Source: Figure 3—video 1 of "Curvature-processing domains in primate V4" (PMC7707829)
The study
The authors image visual cortex of anaesthetised macaque monkeys with intrinsic signal optical imaging and two-photon calcium imaging, to examine how neurons responding to different contour shapes are arranged.

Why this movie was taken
It shows raw single-trial two-photon data from one V4 site (Case 3, about 210 µm deep, 16× objective). Neurons express the calcium sensor GCaMP6s from injected AAV (grey, brighter when calcium rises). The grey box at bottom right shows the visual stimulus, so the white bar there in the first frame is a line stimulus, not a scale bar; the box is empty between stimuli. Stimuli are single curved or straight-edged contours, about 1.6° in size, drifting across 4° in one of eight directions for 2 s, with 3 s intervals. Each condition has seven scans: three during the stimulus, four after. Scans are at 1.3 Hz, played in real time; the image refreshes from top to bottom, mimicking the scan. Frames are motion-aligned and intensity-clipped. The original field is about 830 × 830 µm.

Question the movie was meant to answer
Does fluorescence of V4 cells at this site change when contours are shown, and does it differ between shapes?

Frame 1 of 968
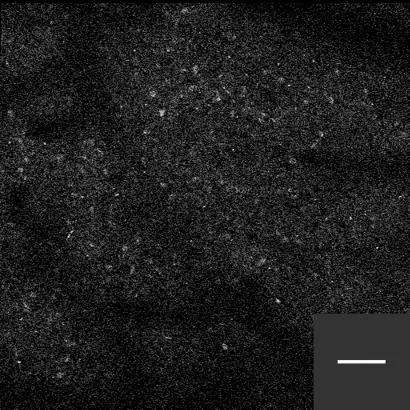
These are neurons in the superficial layers of macaque V4, a mid-level area of the ventral visual pathway, about 210 µm below the surface. V4 neurons pool inputs from V1 and V2 that signal local edge orientation, and from other work many of them prefer particular curves or corners over straight edges. When such a neuron spikes, voltage-gated channels let calcium into its soma; GCaMP6s binds it and brightens, peaking over hundreds of milliseconds and fading over a second or more, so the signal reports recent spiking in slowed form. The experiment probes whether contours drive these cells, and whether straight and curved ones drive different cells.

At this moment the population is near rest. A straight line is already on the screen, but only scattered somata and short, process-like segments stand out weakly from a dim neuropil of axons and dendrites, and no group of neighbouring cells is lit together. The few brighter cells may simply express more indicator or be spontaneously active; one frame cannot separate these from an early response. Broad dark bands crossing the tissue are probably shadows of overlying blood vessels, where silence cannot be judged. This sparse pattern serves as a provisional baseline for the responses to come.

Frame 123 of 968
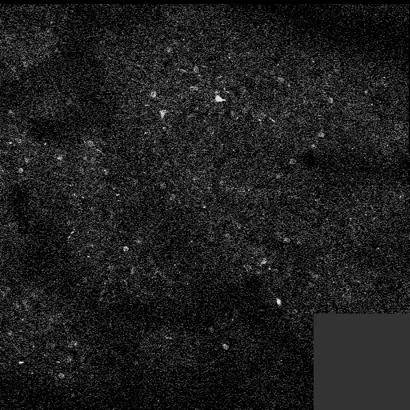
A straight line is not recruiting this patch of V4 as a whole; instead, individual neurons fire on their own schedules. One neuron in the upper middle of the field is weak at first, becomes strongly fluorescent while the line is moving, and is already fading when its row is next read, about half a second after the line disappears. Calcium is probably being cleared from its soma after a burst of spikes, with GCaMP6s releasing calcium slowly. The line may have driven that burst, but the same cell is bright again now, about 2 s into the blank. A slow tail cannot explain this second rise, so the neuron has probably fired spontaneously, through ongoing network activity that persists under anaesthesia. That weakens any claim from one trial that it prefers lines.

A compact cell beside the lower vessel shadow brightens early and stays bright through the blank, suggesting sustained calcium or activity unrelated to the stimulus. A cell near the top edge builds up while the line moves and falls back once it has gone, so it may be responding to it. Most other labelled somata change little and the neuropil rises only slightly, consistent with sparse firing or a poor match to this contour.

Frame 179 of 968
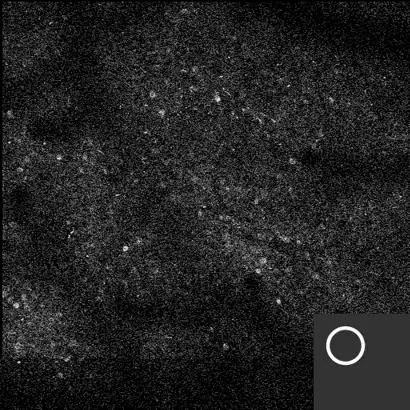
The circle is now recruiting neighbouring cells together, something the line did not do. Through the blank the tissue stays quiet, and the upper-middle neuron that had fired spontaneously dims before the circle appears, as expected when its calcium is cleared. Within about half a second of the circle appearing, diffuse fluorescence rises most in two patches, one at the lower left and one just above the lower vessel shadow, and less in the tissue between them. Several somata brighten too, including a cell left of centre. The diffuse part probably comes from axons and dendrites in the neuropil, where many small calcium signals add up, with some out-of-focus cells contributing.

The upper field has barely changed, but its rows were read just after onset, before spiking and GCaMP6s could build a signal, so a general rise in excitability cannot yet be excluded. Clustered neurons sharing input about curvature would explain the patches, but the circle also differs from the line in its range of orientations, and this is one trial. Drift direction is not the difference, since both contours move along the same diagonal. The compact cell by the vessel shadow does not brighten with the circle, which supports stimulus-independent calcium there.

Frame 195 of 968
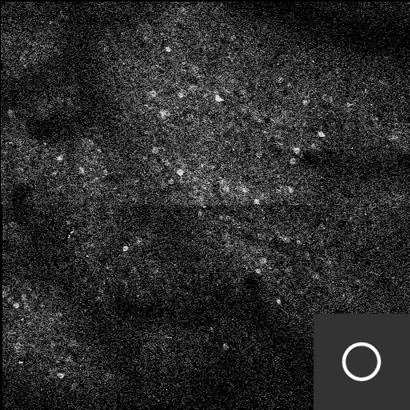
The circle is now driving much of upper V4 at this site, about a second after it appeared. Diffuse neuropil fluorescence rises from the top of the field to its middle, and many somata brighten with it: the upper-middle neuron, a cell near the top edge, cells beside the right vessel shadow, and a cluster in the centre where the neuropil is brightest. Some appear as rings, as expected when GCaMP6s is kept out of the nucleus. Dense local and incoming input to these cells probably produces the shared rise.

The quiet upper field of the previous scan therefore reflected when it was read, not a lack of response. The sharp lower limit of activity is likewise the advancing scan, so the lower half awaits its update. The response is broader than two patches, making local clustering less certain and a general excitability rise harder to exclude. The upper-middle neuron brightened with the line too, so it is probably not line-selective.

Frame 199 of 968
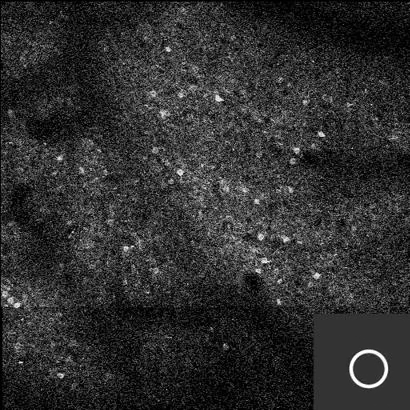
The circle is recruiting the middle and lower-middle of this V4 site as well, so the response now spans nearly all the tissue rescanned since the circle appeared. Each newly read row reports calcium gained since its last visit, about 0.8 s earlier. Neurons above and to the right of the lower vessel shadow, weak or invisible then, are now bright, and two cells at the left edge have joined an already bright neighbour. The neuropil between them brightens too, consistent with many active inputs and GCaMP6s signal still building.

Recruitment is uneven. The compact cell by the vessel shadow gains little, no more than the neuropil around it. The cell left of centre, which had already risen within half a second of onset, adds only slightly more, so it was recruited early and not spared. A uniform increase in brightness would not produce such different time courses, so cells probably differ in input or threshold, though a network-wide rise in excitability remains possible. The lowest tissue still awaits its update, and the upper field has not been resampled.

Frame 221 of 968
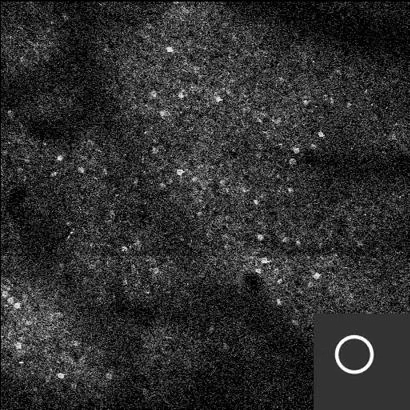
The circle's response is already falling in the centre of this V4 site, while the lower left, last read about half a second before the centre, was close to its height. There, about 1.4 s after onset, neuropil brightens strongly and several somata join or strengthen, so inputs were probably still adding calcium, and the lowest tissue proves unevenly responsive. On the next scan, neuropil and two ring-like cells above the lower vessel shadow dim, as does much of the left, although the circle is still on. GCaMP6s decays slowly, so their drive probably dropped some time before this reading, through adaptation, inhibition or the circle leaving their receptive fields. It has just finished one sweep and restarted. Whether the lower left is falling too is unknown until it is reread.

Nearby neurons diverge: the cell near the top edge brightens and a few left-side somata hold, while most of their neighbours dim and the upper-middle neuron weakens slightly. This argues against a purely uniform excitability change, though row-by-row sampling leaves exact timing uncertain. The compact cell by the vessel shadow has not yet been resampled on this newest scan.

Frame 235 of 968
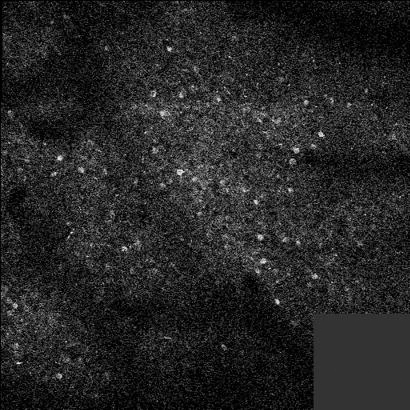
V4's response to the circle is now collapsing, and it began to fade before the stimulus was gone. The lower-left neuropil loses about two thirds of its rise and most of the left-edge neurons weaken, in rows read within about 0.2 s of the circle disappearing. In mouse visual cortex an indicator about as slow as GCaMP6s takes roughly 0.6 s to lose half its signal after a stimulus (PMC4846379), so offset alone probably cannot cause that, and spiking there had likely dropped earlier.

The top of the field, read a few tenths of a second after offset, now loses neuropil signal too, while the cell near the top edge and several upper-middle somata dim but stay visible, probably as their calcium clears. The still-bright middle awaits resampling.

Decay is uneven. A neuron to the right of the lower vessel shadow, lit strongly by the circle, loses more than half of its rise, as expected once its drive stops. The compact cell on the edge of the shadow stays bright as its surroundings fade, again suggesting its calcium is largely stimulus-independent. A ring-like cell deeper in the lower field stands out more clearly, mainly because the neuropil around it has dimmed.

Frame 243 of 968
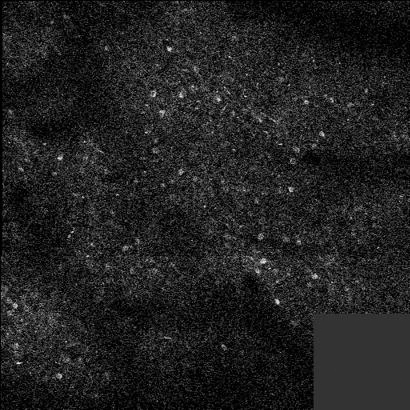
The circle's response is now draining out of the centre of this V4 site, leaving mostly sparse, cell-specific signal. The central neuropil, the brightest tissue a moment ago, loses about four fifths of its remaining rise in one scan, probably because incoming and local activity has ceased and calcium is being cleared from axons and dendrites. The bright ring-like central neuron loses about 60% and drops to a faint soma, and several neighbours nearly vanish. The neuron's loss is about what slow indicator decay allows in 0.8 s, whereas the neuropil's is steeper. Its input had already begun to drop before the circle disappeared, and fine processes may also clear calcium faster. The downward progression follows the scan and is not a travelling wave.

Somata do not fade equally: one right of centre stays bright, as does one on the left while its neighbours dim, perhaps from late or spontaneous spikes. Thin processes also stand out in the upper middle, so a slight focal shift could contribute to some changes. The bright cells bordering the lower vessel shadow, including the compact one, and the tissue below await resampling, so their persistence is not yet evidence of sustained activity.

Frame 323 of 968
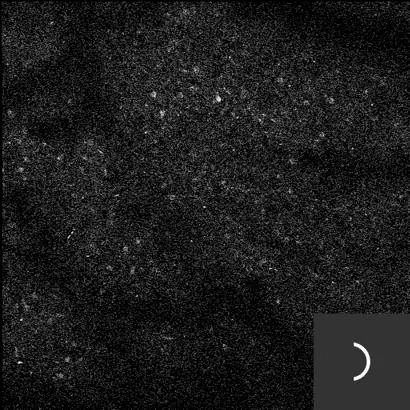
V4 has returned close to rest over the roughly 3 s blank, and the neuropil and the cell bodies recover at different rates. The diffuse lower-left signal and the patch above the lower vessel shadow fall within about the next scan, as many small axonal and dendritic signals probably stop together. Several somata outlast them: the cell near the top edge and the one right of centre stay visible for about two seconds before fading, fitting slow calcium clearance and GCaMP6s unbinding, perhaps with a few late spikes.

One upper-middle neuron, probably the earlier spontaneous one, instead brightens strongly mid-blank, then partly declines. Decay cannot produce that rise, so it probably fired a burst without a stimulus.

The bright cells bordering the vessel shadow have now dimmed too, so my claim of stimulus-independent calcium in the compact one is weakened; a slight focal shift may contribute. A half-circle has just appeared, too recently to judge a response, so this quiet tissue is its baseline.

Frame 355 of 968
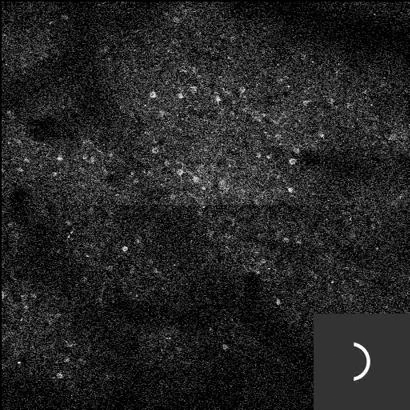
The half-circle is now recruiting V4 neurons in the upper and central tissue, about a second after it appeared. Rows read soon after onset barely change, and the lower half, read a few tenths of a second later, shows a modest rise at the lower left, above the lower vessel shadow and in a few somata. On the next scan, a row of upper-middle neurons and a scattered central group brighten, several as rings, with diffuse neuropil between them. This delay fits spikes and GCaMP6s signal building up; the sharp lower limit is again the scan.

Much of this territory also responded to the circle, so the cells may share curvature input, though any moving contour with varied orientations might drive them. One upper-middle cell fades and the previously bursting one does not strengthen, while neighbours brighten, so recruitment is selective. The cell beside the lower vessel shadow, probably the compact one, brightens this time, further weakening my stimulus-independent reading.

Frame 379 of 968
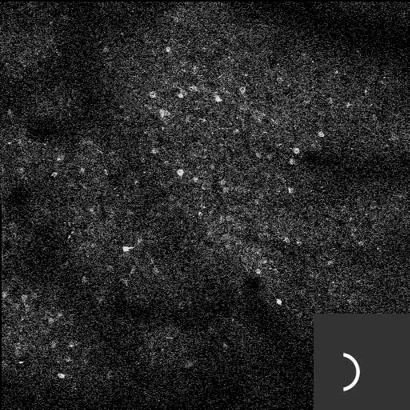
The half-circle's drive is shifting between cells: the lower tissue joins, while the centre is already fading with the contour still on. In the second scan since onset, neuropil above the lower vessel shadow and at the lower left brightens with several somata. The compact cell by the shadow brightens strongly, which it did not do with the circle; it may prefer this contour or fire spontaneously, and one trial cannot decide. The left-of-centre cell strengthens as well, but it also rose early with the circle. Two neurons above and to the right of the shadow that the circle lit strongly stay near rest, a clear cell-level difference between the contours, although the half-circle also drifts along a different diagonal.

In the next scan, the central neuropil and several left-edge and central somata dim. The contour restarted its sweep only about 0.2 s earlier, too recently to explain this with slow GCaMP6s, so drive probably fell before, through adaptation, inhibition or the contour leaving receptive fields. Meanwhile the cell near the top edge, others in the upper middle and two beside the right vessel shadow strengthen. The top-edge cell also built up late with the line and the circle, so it may have an offset receptive field or delayed input.

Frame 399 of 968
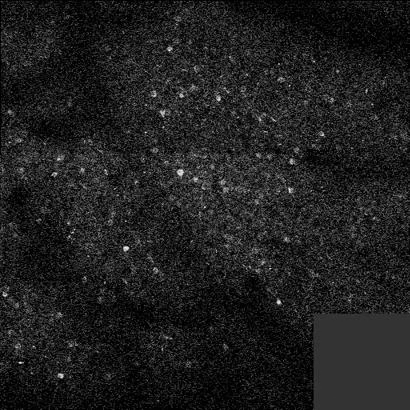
The half-circle's response is now collapsing at this V4 site, and again part of the drop precedes the end of the stimulus. Neuropil and a ring-like cell above the lower vessel shadow dim in rows read around the last moments of the contour. The lower-left neuropil follows within a few tenths of a second of offset, so input there had probably already waned. On the next scan the upper neuropil falls too, as axons and dendrites probably clear calcium together.

Somata diverge. A ring-like cell at the right of the upper-middle row nearly vanishes, and the upper of two cells beside the right vessel shadow fades strongly; its lower partner has not been reread. The top-edge cell persists, as it did only partly after the circle. The compact cell and the one left of centre decline but remain bright, perhaps from slow GCaMP6s decay after stronger spiking. Two left-edge cells in the lower field hold their level while their neighbours dim, suggesting late or spontaneous spikes. The central tissue awaits resampling.

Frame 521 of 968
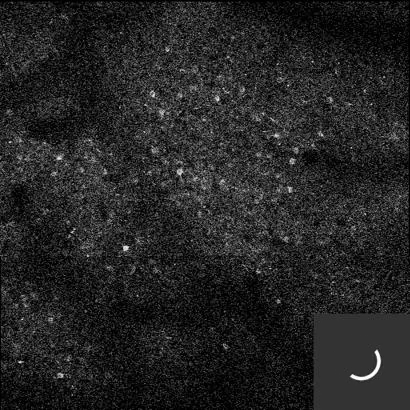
V4 is responding to a new open arc after returning close to rest. When the half-circle ends, the central neuropil and right-of-centre somata lose most of their signal within about one scan. The brightest central neuron and the compact cell by the vessel shadow take longer, as expected if calcium clears slowly after stronger firing. An upper-middle neuron dims and then rises again before the arc appears, so that rise is probably spontaneous.

The arc changes most of the field little at first. About a second after onset, neuropil rises from the top through the centre and left, and the central neuron recovers. Cells beside the right vessel shadow also recover, and another above them appears. Much of this population followed both earlier curved contours, suggesting shared curvature input, though unequal edge content remains an alternative.

The left-of-centre cell brightens within about half a second. It did so with the circle and the half-circle too, so it responds early to all three and shows no preference for open arcs. The top-edge cell stays weak, and the lowest tissue awaits resampling.

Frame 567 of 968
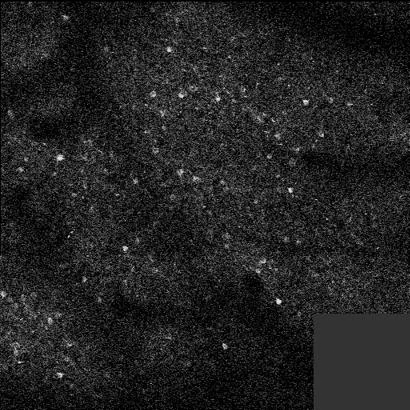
V4's drive from the open arc lasts longer than it did with the circle or half-circle. The lower-left neuropil joins, and the central neuropil keeps strengthening through the next scan, after the sweep restarts, instead of fading early. The arc drifts along the same diagonal as the circle, so its path alone cannot explain the difference. Its edges may keep these cells' preferred features in their receptive fields longer or evoke less adaptation or inhibition, though network state could also explain this. The two neurons near the lower vessel shadow that the circle lit strongly stay near rest again, now with drift direction matched.

The top-edge cell was only late, not weak: it brightens about a scan after the broad upper-field rise. It was also late with the line, circle and half-circle, which strengthens the case for delayed input or an offset receptive field over a preference for curves. The compact cell and another in the lower field intensify in rows read around the arc's end.

After offset, upper and then central neuropil falls, probably as input stops and calcium clears. The left-of-centre and central neurons dim, while the top-edge cell and one at the upper right outlast their surroundings; late spikes or slow GCaMP6s decay could sustain them. The compact cell and lower left await resampling.

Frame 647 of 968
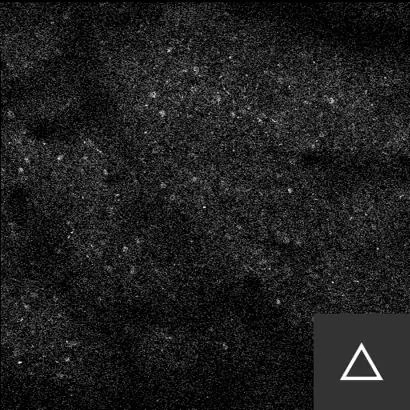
V4 is clearing the open arc's calcium back toward rest, again faster in the neuropil than in strongly active somata. The lower-left neuropil and two cells above the lower vessel shadow lose much of their signal at the next scan, probably because synaptic drive and local spiking have stopped. The left-of-centre neuron, a bright left-edge neuron and the compact cell fade over about two seconds, fitting slow calcium clearance and GCaMP6s unbinding after strong firing. The compact cell rose and decayed with both open contours, so its activity is probably at least partly stimulus-driven.

Not all cells simply decay. One upper-middle neuron brightens mid-blank, and its neighbour and a cell at the upper right recover just before the next stimulus, probably through spontaneous spiking.

A triangle has only just appeared, so these signals form its baseline. With straight edges and corners at several orientations, it offers a useful test of whether the circle's broad response required curvature.

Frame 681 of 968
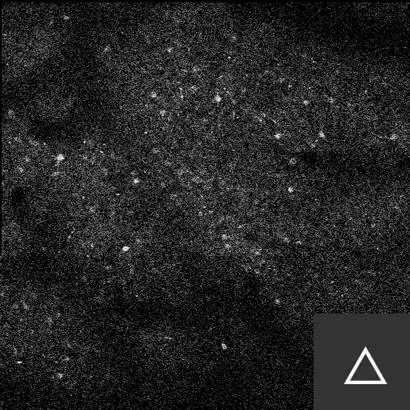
The triangle is now recruiting much of this V4 site, so the broad drive seen with the circle and open contours does not require curvature. Corners or several edge orientations could excite the same network, whereas the line offers one orientation; direction is not the difference, because the triangle drifts along the same diagonal as the first line, the circle and the open arc. A modest rise begins about half a second after onset: the left-of-centre neuron and a ring-like lower-field cell brighten strongly, with weaker neuropil signal above the lower vessel shadow. The left-of-centre cell rose this early with all three curved contours as well, so it does not separate these shapes.

On the next scan, upper and then central neuropil rises with scattered somata near the right vessel shadow, on the left and in a central cluster, as local spiking and input probably build up. Individual cells still differ: an upper-right neuron active before the triangle fades, and the compact cell changes little in the first scan. One upper-middle neuron rose within about 0.2 s of onset, perhaps spontaneously, and strengthens further. The lowest tissue awaits resampling.

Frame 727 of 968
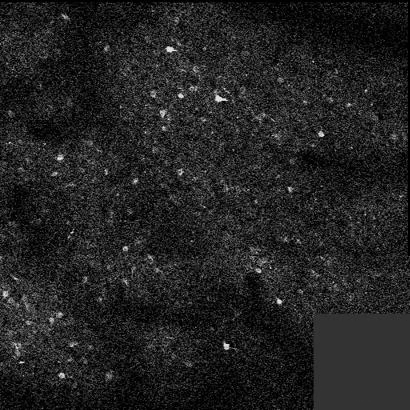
V4's response to the triangle holds or grows through its last second, then drains from the upper and central tissue once it disappears. In the second scan since onset, the lower-left neuropil brightens, as do two small somata bordering the lower vessel shadow, probably including the compact cell, and the ring-like lower-field cell. That lower-field cell barely changed with the circle, while the two neurons near the shadow that the circle lit strongly stay near rest, so the two shapes drive partly different cells. The lower left gains more somata in rows read around the triangle's end, so it weakened early with the circle and half-circle but not here. This argues against fixed adaptation alone; the triangle may have kept stronger input on these cells, or network state may have differed.

Central neuropil largely persists while the triangle is on; two central somata dim but several others strengthen. After offset, upper and then central neuropil falls, and the left-edge, left-of-centre and several right-side neurons weaken. The top-edge cell and one upper-middle neuron instead reach their brightest, and a smaller one between them strengthens, through late or spontaneous spikes added to slow GCaMP6s decay. The top-edge cell is thus late again, this time without a curve. The lower tissue has not been reread since offset.

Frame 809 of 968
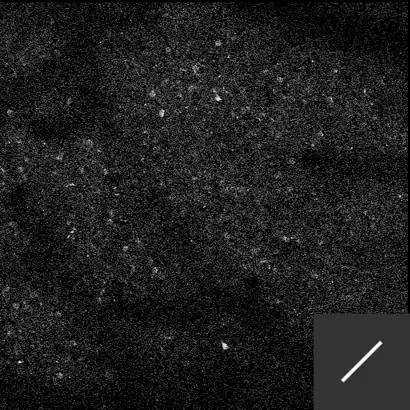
V4 is clearing the triangle's calcium and returning to rest, again at cell-specific rates. The lower-left neuropil drops steeply at its first full reading after the triangle ends, and most left-edge somata fade with it, probably because input and local firing there stop together. The top-edge cell loses about 60% of its signal by its next reading, in line with slow GCaMP6s decay after firing stops, while the very bright upper-middle neuron takes about two scans. Of the two small somata by the lower vessel shadow, one soon disappears and the other declines over most of the blank, fitting slower GCaMP6s decay after stronger firing.

A right-of-centre neuron instead brightens well over a second into the blank before fading, and an upper-middle neuron weakens, then recovers before the next stimulus. Spontaneous spikes probably explain both, although a slight focal shift could contribute. The lower-field cell that brightened with the triangle remains bright throughout the blank. It was dim beforehand, so continued firing is likelier than high resting fluorescence.

A line has only just appeared, too recently for a response. This quiet state is the baseline for asking whether a single orientation again recruits V4 weakly.

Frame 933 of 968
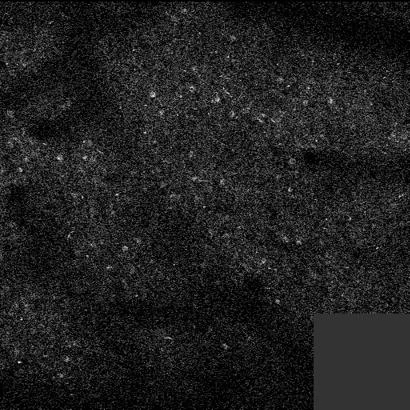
V4 is again only sparsely recruited by the line, with little of the broad neuropil rise that followed the circle, open contours and triangle. A left-edge neuron and two of its neighbours brighten about a second after onset with a modest neuropil rise around them, then weaken before the line ends; a central soma becomes clearer, while an upper-middle neuron dims. The line probably gives most cells too little matching input, since it offers one orientation. This line has a new orientation and direction, yet the result matches the first trial, in which the line drifted the same way as the circle. Two trials still cannot cover every orientation.

The brightest upper-middle neuron then flares in rows read about half a second after the line ends, and fades within a scan or two. A few nearby somata rise more weakly, so a spontaneous burst or a late response is likely. Late in the blank, neuropil over the whole field drifts up about as much as it did during the line, so that small rise cannot be told from ongoing activity.

The lower-field cell that stayed bright after the triangle drops close to its resting level in a single scan, about 0.6 s into the line, and stays dim. That is steeper than GCaMP6s usually allows after spiking stops, so a local focal shift may contribute, though the field as a whole keeps its fine structure.

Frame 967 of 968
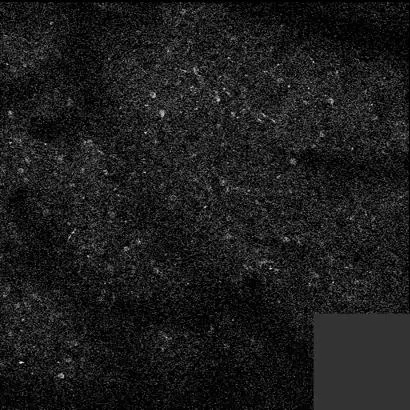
V4 ends the trial near rest: the last scan of the blank shows sparse activity in single cells, and the slight neuropil drift of the preceding scans subsides, so the line leaves no broad after-response. The left-edge neuron that brightened with the line fades, as does a neighbour, probably through calcium clearance. An upper-middle neuron brightens strongly while the cells around it change little, and a lower-left soma becomes clearer; with no stimulus present, spontaneous spikes are likely.

Some changes probably reflect a slight focal shift: a ring-like cell beside the right vessel shadow fills in, and thin processes change outline or appear. The small cell by the lower vessel shadow nearly vanishes, which could be either.

Across these single trials, contours containing several orientations recruited the site broadly, and the line did so weakly both times, although the first line drifted in the same direction as the circle, open arc and triangle. The triangle's success means curvature is not required. Some cells followed the circle and others the triangle, but firm cell-level preference would need repeated trials.

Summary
V4 neurons pool oriented-edge signals from earlier visual areas. When they spike, calcium enters and GCaMP6s brightens, reporting firing with a lag and a slow decay. Taking playback as about 30 frames/s, a line (0–2 s) recruited this site only sparsely. The circle, appearing near 5.4 s, raised neuropil and many somata together by about 6.5 s, probably through shared input and local spiking. Its mean rise was about twice that of the other multi-orientation contours. Part of that signal fell before offset, and most was lost by 8 s. The half-circle (from 10.7 s) drove an overlapping population and also faded early in places. The open arc (from about 16 s) and triangle (from 21.5 s) sustained central activity longer. A second line (from 27 s) was weak again, and the site ended near rest at 32 s. After each broad response, diffuse neuropil generally dimmed within about one scan, while strongly active somata took up to about 2 s, probably clearing calcium slowly. Some neurons also fired during blanks, so ongoing activity overlaps with visual drive.

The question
Yes to the first part: fluorescence rises when contours appear. Near-rest frames (1, 647, 967) contrast with the circle (195–221), half-circle (355–379), open arc (521–567) and triangle (681–727). Of about 246 detectable somata, 73 rose clearly above their surroundings with the circle, 56 with the half-circle, 59 with the arc and 60 with the triangle, but only 12 and 3 with the two lines; blank periods gave 0–6.

The second part is yes within these trials, though not yet established as tuning. The first line, circle, arc and triangle drifted along the same diagonal, so direction does not explain the line's weakness. The triangle's broad response shows curvature is not required. Individual cells also differ: two neurons above and to the right of the lower vessel shadow light up strongly only with the circle, while a lower-field cell and one left of centre respond most to the triangle. Other work in awake macaques finds V4 neurons preferring curves or corners clustered in domains (PMC8175081). However, each shape other than the line appears once, the half-circle and second line drift differently, spontaneous bursts occur, and the intensity-clipped display distorts amplitudes.

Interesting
1. Central and left-side signals fall before the circle and half-circle disappear, but persist more with the open arc and triangle. The circle, arc and triangle follow the same path, so path alone is not the reason. Adaptation, inhibition or shape-specific timing of edges in receptive fields could explain it. The early fall is fairly secure; its cause is not. Faster imaging with stationary and drifting contours, plus receptive-field mapping, would separate these.

2. The neuron near the top edge builds up late with the first line, all three curved contours and the triangle, peaking after offset with the triangle. The lag is therefore not specific to curves. It may have an offset receptive field or delayed recurrent input, but its row is read only every 0.8 s and earlier in each scan than the centre, which exaggerates the lag. Confidence is moderate. Reversing drift direction should change its timing if position is the cause.

3. Upper-middle neurons brighten during blanks while their neighbours change less; one flared about 2 s into the blanks after both the first line and the circle. This probably reflects cell-specific spontaneous firing that persists under anaesthesia, though late responses or focal shifts could contribute. The field's fine structure stays similar throughout, so a large focal change is unlikely. Confidence is moderate. Long stimulus-free recordings with a calcium-insensitive reference fluorophore, or targeted electrophysiology, would test it and show how much it distorts single-trial tuning.

